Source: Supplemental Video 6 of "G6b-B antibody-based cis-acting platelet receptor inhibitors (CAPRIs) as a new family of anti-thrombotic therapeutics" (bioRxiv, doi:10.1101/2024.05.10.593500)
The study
The authors build bispecific single-chain antibody fragments that link the platelet co-inhibitory receptor G6B to an activating receptor, either the collagen receptor GPVI or the Fc receptor CD32A. They test how these and single-target control fragments affect platelet function, including in blood flowing over collagen.

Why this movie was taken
It is one of eight movies of the collagen flow assay, covering untreated blood and seven treatments. Here, hirudin-anticoagulated whole blood from a healthy human donor was incubated with 0.2 µM GPVI scFv (a single-target fragment of the anti-GPVI antibody 3J24, reported to bind outside the ligand-binding site) for 15 min at 37°C. It was then perfused through a channel coated with collagen fibrils at 1,500 s-1 for 5 min at 37°C. Single-panel differential interference contrast (DIC) view, with no fluorescent marker. The printed clock runs from 00:00 to 05:00 (min:s); 31 frames, so about 10 s apart. Scale bar 20 µm. The 'videocandy.com' text is a software watermark.

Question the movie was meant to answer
In blood treated with GPVI scFv, do platelets adhere to the collagen surface and aggregate under flow, and how does this change over 5 min?

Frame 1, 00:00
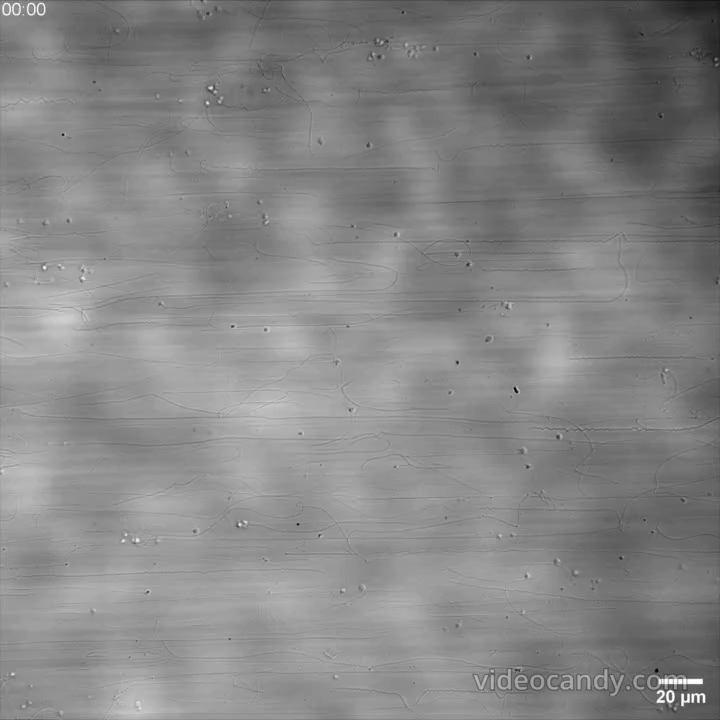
The system is the first step of haemostasis, rebuilt in a channel: platelets in flowing whole blood meeting exposed collagen. At a shear rate as high as 1,500 s⁻¹, other work shows that plasma von Willebrand factor settles on collagen and slows platelets through GPIb. GPVI then binds collagen, clusters and signals through the ITAM of its FcRγ partner, switching on integrins: α2β1 anchors the platelet and αIIbβ3 links it to others, while released ADP and thromboxane recruit more. Hirudin blocks thrombin but spares the calcium integrins need, so growth here should depend mainly on collagen signalling rather than on thrombin or fibrin.

The GPVI scFv engages GPVI alone, without bringing in the inhibitory receptor G6B. Because it reportedly binds outside the ligand site, the test is whether occupying GPVI this way leaves adhesion and aggregation intact.

At 00:00 the surface is almost unoccupied. Collagen fibrils lie bare, mostly aligned along one axis (probably that of flow) with some looping across. Scattered bodies of about 2–3 µm, some in small groups, are probably early-arriving platelets; a few smaller, darker specks look more like debris, though unlabelled DIC cannot settle it. No sizeable aggregate has formed. Faint streaks along the fibril axis may be red cells passing above the focal plane, but one frame cannot confirm flow.

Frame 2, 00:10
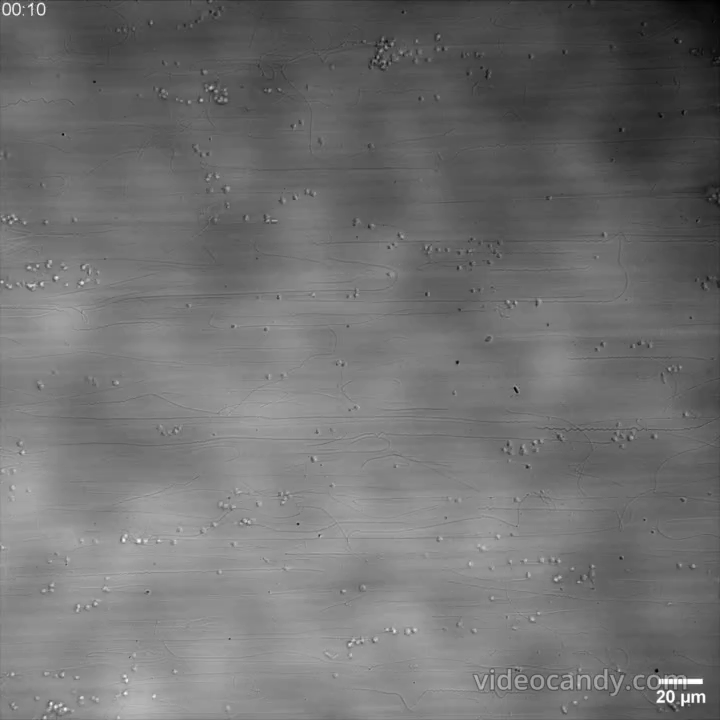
Platelets are now being captured quickly from the flowing blood, so pretreatment with the GPVI scFv has not prevented the first adhesion step. In 10 s the adherent cells have at least doubled, to about 5% of the surface, much as in the untreated movie at the same clock time. Many of the new arrivals sit in short rows on or beside fibrils, while other fibril stretches stay bare. Several small groups already present have gained members, probably because collagen and its bound von Willebrand factor are patchy, and because attached platelets help catch the next ones.

Many of the earlier cells hold their positions, which implies firm attachment, probably through integrins as well as GPIb. The groups are still loose, with individual rounded platelets distinguishable, so αIIbβ3-driven aggregation is at most beginning. GPIb and α2β1 could support this capture with little GPVI signalling: in other work at 1,000 s⁻¹, a GPVI-blocking nanobody reduced thrombus formation on collagen I without reducing adhesion [PMC9804350]. Growth into packed aggregates will therefore be the stronger test.

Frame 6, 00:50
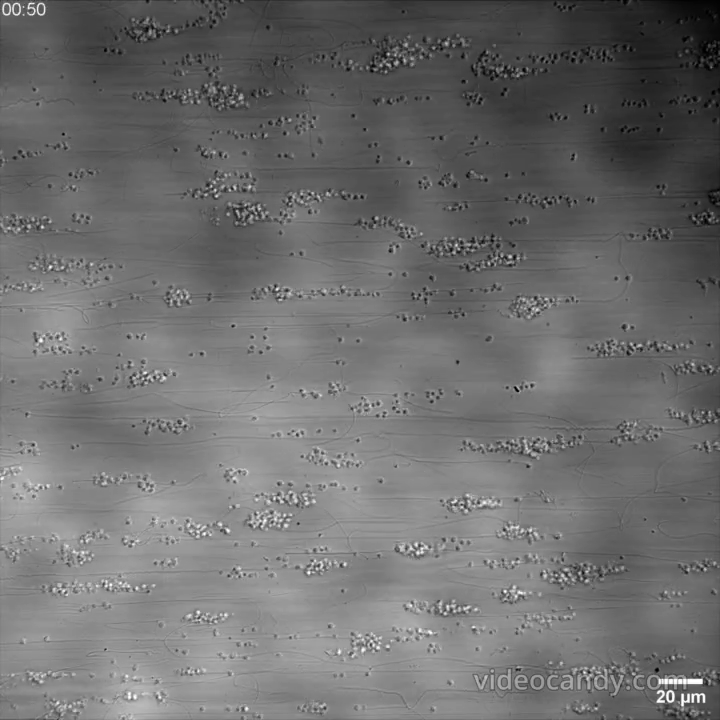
The platelets have moved from adhesion to aggregation, so the GPVI scFv has not blocked this step either. Over 40 s, loose groups at many sites fill into crowded, elongated clusters, some about 50 µm long. New clusters also appear on fibrils that were bare, while much of the surface between stays empty. Incoming platelets therefore favour sites already holding platelets. This fits αIIbβ3 on neighbours being bridged by fibrinogen and von Willebrand factor, with ADP and thromboxane from the first cells probably activating those arriving.

Many clusters keep one end in place and lengthen from the other, often trailing a thin tail. Growth is probably downstream, where flow slows and released agonists collect. Overlapping cells suggest some layering, though DIC gives no height.

Most platelets remain rounded and distinguishable, so the clusters are not yet tightly compacted. Enough activation persists for growth, probably including GPVI signalling, but partial inhibition can be judged only against untreated blood.

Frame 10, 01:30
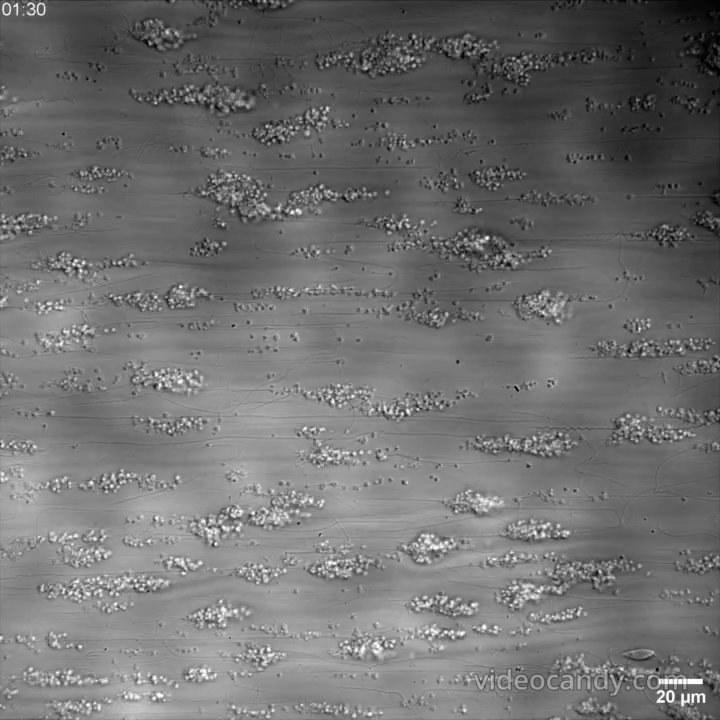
The platelet aggregates are now thickening and merging, so αIIbβ3-dependent cohesion continues despite the GPVI scFv. Over 40 s of steady growth, most clusters widen as well as lengthen and many fuse with neighbours, the largest becoming a nearly continuous string about 100 µm long. Incoming platelets still mainly join existing aggregates, leaving much of the collagen between them sparsely covered.

The larger aggregates probably now rise several platelets deep, since their cells overlap and their tops blur out of the surface focal plane. The streaks of passing blood, probably red cells, also bend around some aggregates, which supports flow along the main fibril axis. Thicker aggregates rely more on platelet–platelet bonds, probably sustained by ADP and thromboxane as well as by collagen signalling at the base.

One or two small groups have faded in place without joining an aggregate, perhaps because their platelets are flattening on collagen. A spindle-shaped body about 15 µm long, lodged among the platelets, may be a red cell stretched by shear.

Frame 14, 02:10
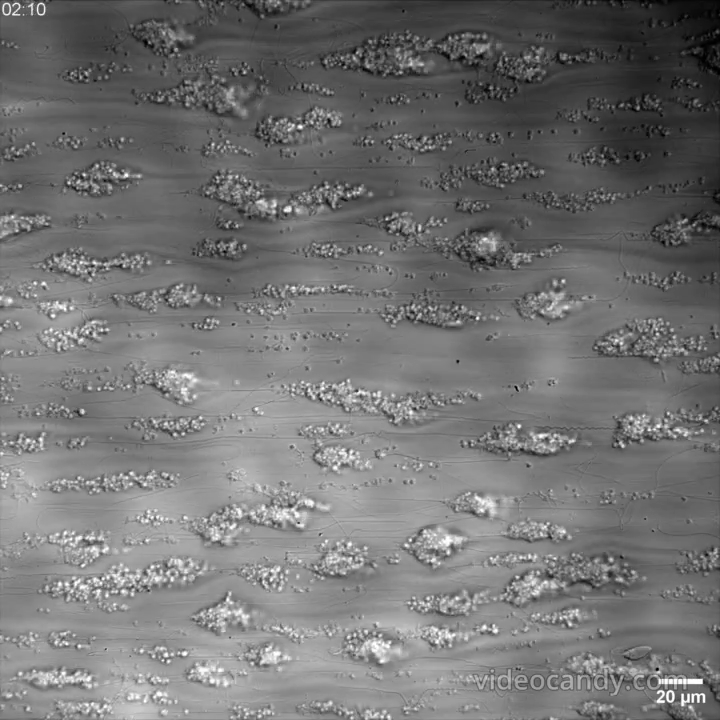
The platelet aggregates now probably grow upward as well as outward and become more compact, so cohesion through αIIbβ3 still outpaces detachment despite the GPVI scFv. Surface coverage rises more slowly than before, from roughly 35% to 43% in 40 s, while many aggregates gain dense bodies whose tops blur above the focal plane, often toward the presumed downstream end, and the passing blood bends around more of them. Some sparse rows have filled into broad aggregates, and several neighbours have fused, while many small groups on the collagen between them change little. Capture therefore still favours existing aggregates, where ADP and thromboxane probably activate arriving platelets.

Some clusters shorten as they become denser, and the long string noted earlier now looks like a chain of separate lobes. Platelets are probably pulling on one another through actomyosin linked to αIIbβ3, though loss or rearrangement of loose edge cells could contribute. No large aggregate visibly breaks away. Build-up alone does not exclude GPVI blockade: in the companion movie with the ligand-blocking glenzocimab fragment, aggregates also grow, but over about half this area by 02:10, whereas untreated platelets cover about 60%. The intermediate cover here fits partial interference at most, and donor differences could also contribute.

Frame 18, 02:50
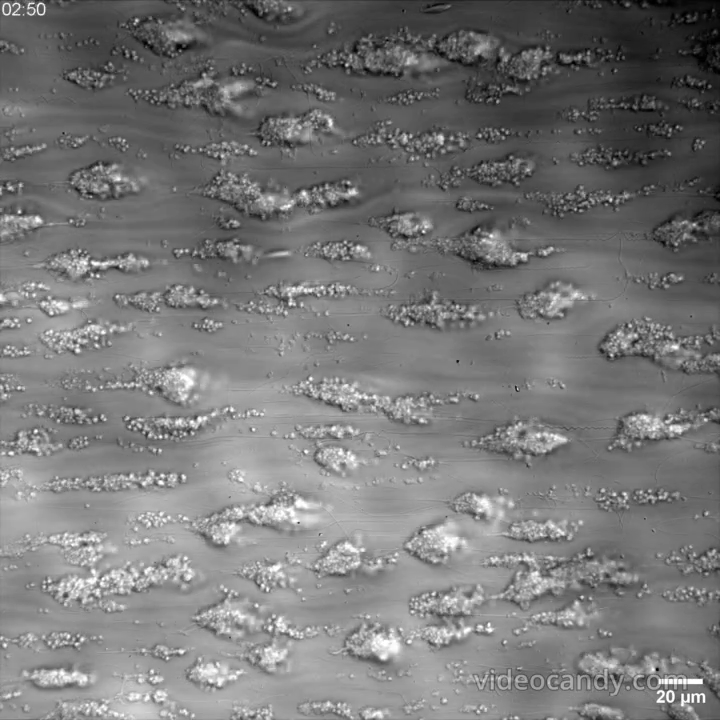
The platelet aggregates are now consolidating, packing tightly at the core while still capturing cells at their edges. Several loose clusters draw in to shorter, smooth-edged bodies over the 40 s. Individual platelets become hard to resolve in their centres, partly because thick regions lie out of focus, while rounded, looser cells remain around the margins. αIIbβ3 outside-in signalling to actomyosin probably drives this tightening. Because hirudin blocks thrombin, ADP, thromboxane and collagen signalling are the likely stimuli.

Growth continues more slowly and unevenly: some rows lengthen, a few neighbours join, and blurred plumes extend from the presumed downstream ends of tall aggregates. Several scattered platelets between aggregates fade, but the nearby collagen fibrils lose contrast too, so a small focus drift probably explains much of this, with spreading or detachment accounting for at most some. The collagen there remains sparsely covered.

The spindle-shaped body left between 02:30 and 02:40, fitting a transiently snagged red cell. Sustained packing suggests that GPVI scFv leaves enough activation for stable cohesion, though not necessarily normal GPVI signalling.

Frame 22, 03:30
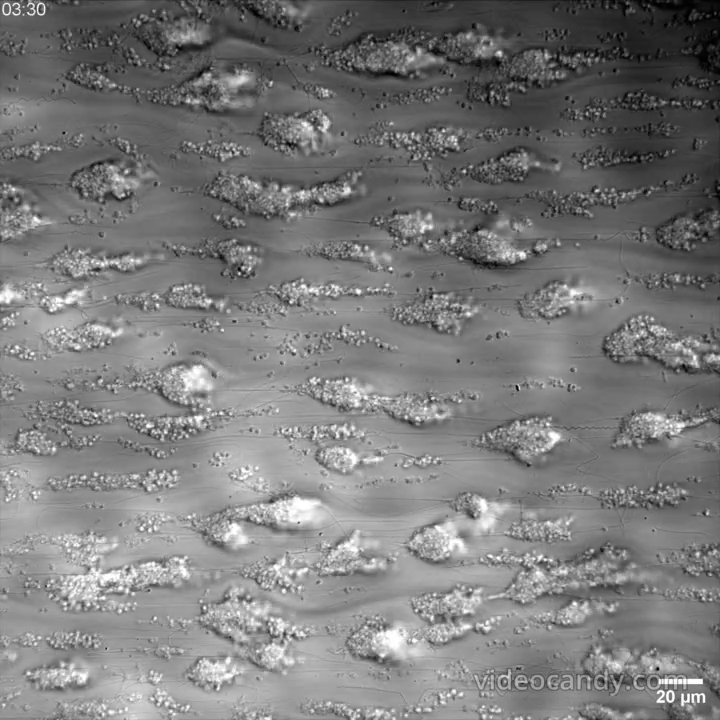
The platelet system is doing two things at once: existing aggregates keep contracting and fusing, while collagen between them captures platelets again. Over 40 s, rounded cells gather in several sparse gaps and some thin rows fill in, although a slight focal shift toward the surface may exaggerate the gain. The fibrils therefore still offer adhesive sites, probably through von Willebrand factor–GPIb and α2β1, with or without full GPVI signalling.

In several large aggregates, cores tighten into rounder bodies or separate lobes while blurred downstream ends broaden, and a few neighbours connect. This fits continuing αIIbβ3–actomyosin contraction alongside recruitment to sheltered ends. Between 03:10 and 03:20 a compact clump about 15 µm long appears beside the raised downstream end of one loose row, where only a few single platelets had sat, and by 03:30 it is joined to the row. The row itself stays in place, so the clump probably arrived from upstream or swung down from above the surface, rather than forming by contraction of the row. A spindle-shaped body trailing from that end disappears in the same 10 s, probably another snagged red cell.

No large aggregate is lost, so cohesion still resists shear despite the GPVI scFv.

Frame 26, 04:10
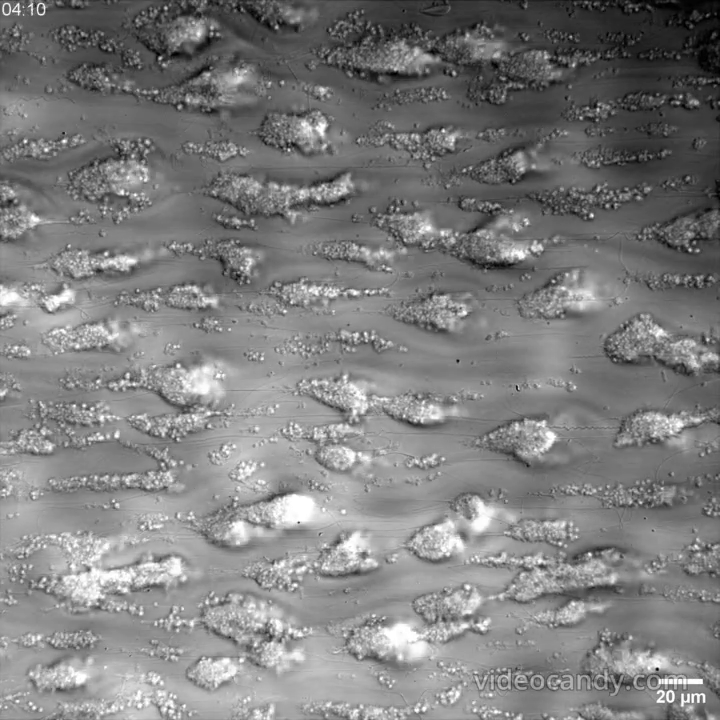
The aggregates are now remodelling more than spreading, as contraction and capture continue together. Over 40 s, ragged clusters draw into smoother, denser bodies. One pair becomes two compact lobes joined by a narrow bridge, while its upstream lobe gains a small side bud. This fits αIIbβ3 transmitting actomyosin tension between neighbouring platelets, although shear could also help fold loose edges inward.

Capture remains local: platelets crowd around the margins of one broadening aggregate, blurred plumes enlarge on the presumed downstream side of others, and one tall aggregate now meets the cluster downstream of it. A few platelets also appear in the wake of another. Slower flow and agonists retained there probably favour attachment.

Between aggregates, recruitment is mixed: some small groups fill in, while one sparse row looks fainter, through loss, flattening of its platelets or a slight focus change. The large aggregates are the stable part, since none of them is lost. Cohesion therefore persists despite GPVI scFv, probably needing little new collagen signalling by now.

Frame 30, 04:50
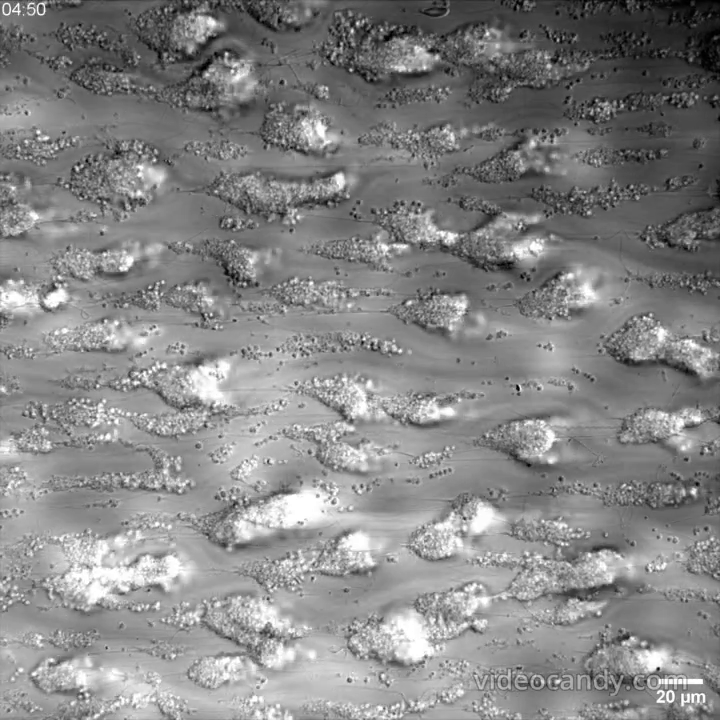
The platelets are still aggregating near the end of the perfusion, and capture has picked up again while neighbouring aggregates fuse. From about 04:30, and most clearly by 04:50, single rounded platelets collect along aggregate margins and on collagen between them, and one sparse row fills in. Their darker outlines suggest a small focus shift that may inflate the count, but cells appear at previously empty sites, so some gain is real. Their durability is untested.

Two lobes of one tall aggregate merge into a single elongated body, a compact round clump broadens into its upstream neighbour, and other gaps narrow. New platelets probably bridge these gaps through αIIbβ3 while actomyosin pulls the cells together. Downstream plumes also enlarge. A rod-shaped body seen against one aggregate at 04:30 is gone by 04:40, fitting another snagged red cell.

No large aggregate is lost. GPVI scFv therefore permits adhesion and sustained aggregation here. Growth looks weaker than in the untreated and CD32A scFv movies, where by this stage tall, out-of-focus masses crowd the field; here the aggregates remain mostly separate bodies with bare collagen between them.

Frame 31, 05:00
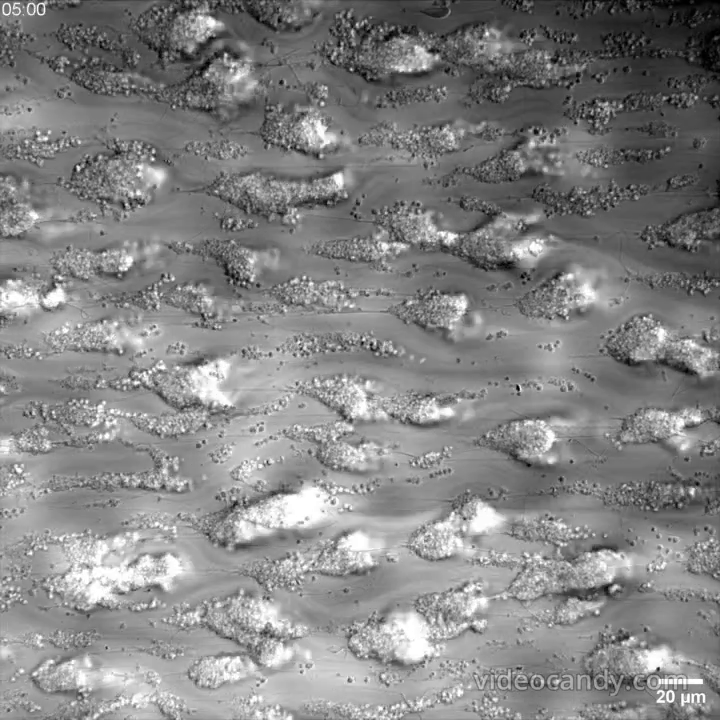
The platelet aggregates hold firm to the end of perfusion, with only modest growth in these last 10 s. Most of the single platelets captured by 04:50, including short rows on otherwise bare collagen, are still in place, which points to at least brief firm attachment. A few more join these rows, and a small clump appears beside the downstream end of one large aggregate. The blurred tops of some tall aggregates change shape, probably because their outer platelets are loosely bonded and shift with drag while the cores stay fixed. No large aggregate detaches or fuses.

Over 5 min, GPVI scFv-treated platelets adhered, built large multilayered aggregates and compacted them. Occupying GPVI outside its ligand site therefore did not abolish collagen-driven aggregation here. Beside the companion movies the outcome is intermediate: platelets cover roughly 63% of the surface, against about 78% in untreated blood and 36% with the ligand-blocking glenzocimab fragment, and their aggregates stay less massive than the untreated ones. That fits partly reduced GPVI signalling, with GPIb, α2β1, ADP and thromboxane probably sustaining the rest. Single movies, which may differ in donor and focus, cannot size the effect.

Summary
Flowing platelets use GPIb on collagen-bound von Willebrand factor to slow down, then collagen receptors and integrins to attach; αIIbβ3, ADP and thromboxane let attached cells recruit others. That sequence is known from other work; unlabelled DIC shows only its outcome. At 00:00 the collagen is almost bare. By 00:10 the adherent platelets have at least doubled, and by 00:50 they form crowded clusters up to about 50 µm long, covering roughly a quarter of the surface. Through 01:30 the clusters widen and fuse, and by 02:10 many rise above the focal plane and bend the passing blood. From 02:10 to 04:10 many draw into denser, smoother bodies, probably through actomyosin pulling on αIIbβ3, while platelets still join their margins and presumed downstream ends. Between aggregates, capture is patchy, with gains around 03:20–03:30 and again from about 04:30. At 05:00 large, multilayered aggregates remain, with no large one seen to detach.

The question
Yes: platelets treated with GPVI scFv adhere to collagen and aggregate under flow. Adhesion is clear by 00:10, aggregation by 00:50, and probable multilayered growth from 01:30 to 02:10. Consolidation follows (02:50–04:10), with growth and fusion continuing to 04:50 and modest gains by 05:00. Against the companion movies, growth looks reduced but not blocked: final coverage is roughly 63%, against 78% in untreated blood and 36% with glenzocimab, and the aggregates are less massive than in untreated blood. At 04:40 the CD32A scFv control covers about the same area as here, with taller-looking masses, so thrombus build-up separates this movie from the controls better than area does. The authors likewise report a partial effect. These are approximate areas from single representative movies; DIC gives no aggregate volume, and GPVI occupancy and signalling are not shown.

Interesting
1. Aggregates tighten and round from about 02:10 although hirudin blocks thrombin. ADP, thromboxane and collagen signalling may suffice: in thrombin-inhibited blood on collagen, ADP and thromboxane inhibitors reduced clot contraction, measured after low-shear flow was stopped [PMC9192180]. I am confident of the compaction, less so of its cause, since drag could fold edges inward. Test with blebbistatin or P2Y12 blockade, using confocal volume and packing density.

2. Platelets favour existing aggregates and their presumed downstream ends, leaving collagen between them sparsely covered; early on, new cover lies nearly twice as often on the downstream as on the upstream side. Slower flow and retained agonists could explain this, as could patchy von Willebrand factor. The pattern is clear; the mechanism is uncertain. Test by labelling von Willebrand factor, tracking arriving platelets and adding apyrase.

3. Single platelets gather on sparse collagen from about 04:30, late in the perfusion. Growing aggregates may redirect flow and platelets into the gaps. Confidence is moderate, because a focus shift may inflate the count, just as focus drift probably made some earlier platelets seem to fade. Test with labelled platelets, fixed focus, flow-tracking beads and longer perfusion.

